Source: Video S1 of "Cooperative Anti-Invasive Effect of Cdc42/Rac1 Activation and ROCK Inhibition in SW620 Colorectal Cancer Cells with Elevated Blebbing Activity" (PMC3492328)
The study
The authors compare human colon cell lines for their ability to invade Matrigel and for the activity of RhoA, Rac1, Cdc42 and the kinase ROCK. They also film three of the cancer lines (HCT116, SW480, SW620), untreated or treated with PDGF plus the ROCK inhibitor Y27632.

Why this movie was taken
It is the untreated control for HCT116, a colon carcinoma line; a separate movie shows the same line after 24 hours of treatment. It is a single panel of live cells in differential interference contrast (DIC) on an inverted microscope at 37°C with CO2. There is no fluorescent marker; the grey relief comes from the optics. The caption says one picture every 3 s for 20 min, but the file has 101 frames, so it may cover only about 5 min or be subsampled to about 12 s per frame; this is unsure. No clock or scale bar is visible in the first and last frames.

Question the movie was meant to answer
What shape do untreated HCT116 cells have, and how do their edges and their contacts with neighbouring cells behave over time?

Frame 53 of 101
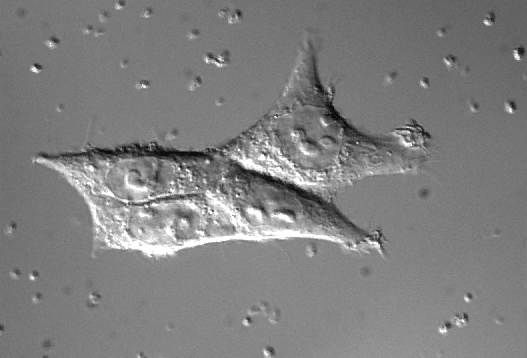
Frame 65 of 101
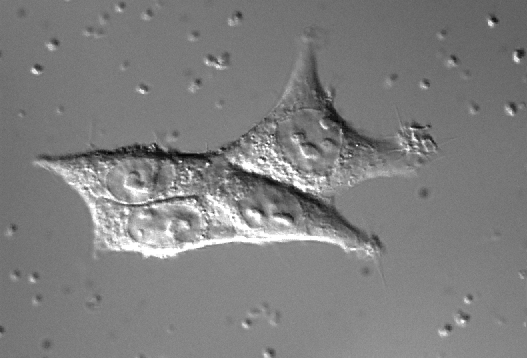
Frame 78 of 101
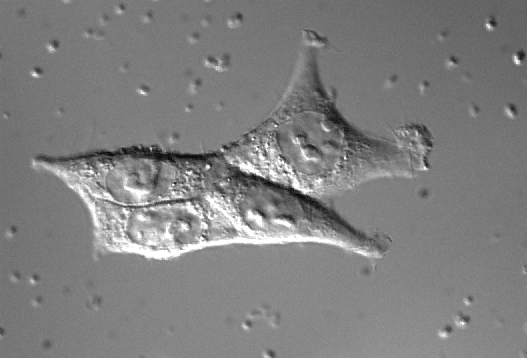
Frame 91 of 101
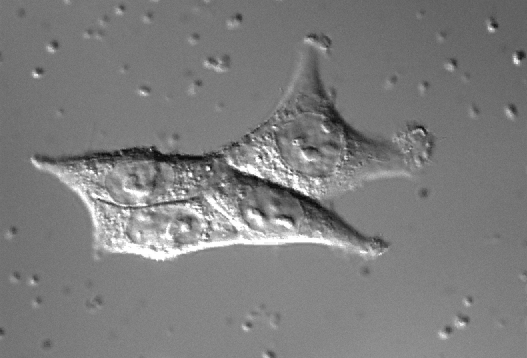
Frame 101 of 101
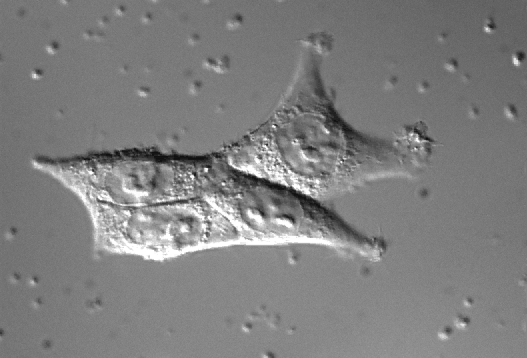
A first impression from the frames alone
The upper left and lower right nuclei may share one binucleate cell. Seen: as focus rises, the seam between the two left nuclei ends in a kink and continues into a sharp diagonal ridge down to the lower margin (clearest in frames 78-101). Together they close off the lower left cell. No third boundary runs from the kink up to the step against the upper cell, where a three-cell meeting point should have one. Granular cytoplasm looks continuous between the two nuclei in every focal plane passed through. Inference: one long binucleate cell may arch over the lower left cell, giving three cells and four nuclei. Its pointed far left corner and ruffling lower right corner would then be two ends of the same cell. Failed cytokinesis, cell fusion or a late unfinished division could each produce this. The alternative is a thin, strongly overlapping border that DIC cannot show.

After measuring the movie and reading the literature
Missing cell border does not show shared cell
In one group of colon cancer cells two nuclei seem to share a cell because no border shows between them, but a border on the straight route could often escape this kind of microscope, so the film cannot tell one two-nucleus cell from two touching cells.

The direct tests, a membrane stain or cytosol exchange, cannot be run on this film, so the question of one cell or two stays open. The evidence concerns one pair of nuclei in one island.

Seen: the seam between the two left nuclei ends in a kink, and a bright diagonal ridge continues to the lower margin, closing off the lower left cell. No convincing third line runs from the kink to the step against the upper cell. The straight route has a step of about 12 grey levels and a steeper route 13-16, no more than random cytoplasm lines of the same angle, whereas seam and ridge give 59.

How much does that absence mean? DIC shows relief along one axis, here 40-46 degrees by debris. The straight route lies only about 12 degrees from it. When I added artificial borders to random lines, a ridge-strength border on that route was detected in 32% and a seam-strength one in 66%; on the steeper route a ridge-strength border was detected in 79%. A missing line is therefore weak evidence, not none.

Several results went against a purely optical account. Three of four pieces of the upper cell's left edge, which also lies along the blind direction, exceed the random-line threshold. A piece of border in the treated HCT116 movie stays visible along its axis, and in untreated SW480 cells a border is missing about 33 degrees off the axis. Overlap of thin cell edges would be needed as well.

The claim of continuous granular cytoplasm is not confirmed. A granule-poor strip lies along the straight route throughout, with a dip matched by 1 of 480 random lines. Yet the true seam and ridge lack such a dip, so it does not prove a border. Granules never crossed (0 of 28), but barely crossed control lines either.

I favour two touching cells with a weak, probably overlapping border (about 70%, inferred). A binucleate cell is about 22%; its cause, if real, is untested. Incomplete borders were seen by eye in three of four other movies opened.

The paper's text that I read mentions no binucleate cells; Fig. 3 shows this island and Fig. 4 another field. Mistaking neighbours for a binucleate cell is documented, DIC's directional contrast is known, and spontaneous tetraploid HCT116 clones are known. Nothing new is established.

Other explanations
1. One binucleate cell (failed cytokinesis or fusion; cause untested), about 22%. For: no third line on either route; seam and ridge join at the kink; the power figures above make a strong border on the steeper route unlikely. Against: granule fields are separated by an unusual gap, although one cell with two perinuclear granule clusters could also give that; nuclei far apart. No division or fusion is filmed.
2. Late division with a bridge, about 3%. Against: no midbody or narrow neck, both nuclei large with mature nucleoli (by eye).
3. Strongly oblique overlapping flaps: a variant of the best explanation, not separable from it. It would weaken the line at any angle and so survives the steeper-route power test.
4. Drift, averaging or compression erasing a line: about 2%; the seam and ridge stay sharp in the same averages.
The remaining few per cent are unassigned.

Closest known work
Nearest: PMC11755469 (opened): in adherent human lens epithelial cells two neighbouring mononucleate cells can be mistaken for one binucleate cell. Same pitfall; there DAPI without a cytoplasm stain, here DIC.
PMC10097662 (opened): conventional DIC creates contrast along one direction and not the orthogonal one. Same optics; not HCT116 contacts.
PMC5391719 (opened): HCT116 gives spontaneous tetraploid clones. Makes a doubled cell unsurprising; does not show two distant nuclei in one adherent cell.
PMC11965415 (opened): multinucleation of p21-null HCT116 under doxorubicin. Drug-induced, unlike here.
PMC4224386 (opened): tetraploid HCT116 after Nutlin. Drug-induced.
Left as new: nothing established; only one unresolved pair of nuclei.

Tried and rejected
First registration treated frames as RGB and gave unusable pictures; redone in grey. Granule crossing: no power. Hidden-edge search at 56 and 77-80 deg: nothing above random lines. Claim that the blind direction alone explains the gap: narrowed after the injection test and the S1, S2 and S3 controls went partly against it. Claim that the granule gap marks a border: rejected, because the true seam and ridge lack it. Spectral shear estimate for S1, 59-69 deg, disagrees with the debris estimate of 40-46 deg; I used debris, since cell structures bias the spectrum, and if 59-69 deg were right the straight route would still lie near the axis. S3 axis from debris 28 deg (16 particles). Frame interval remains unsure and was not needed.

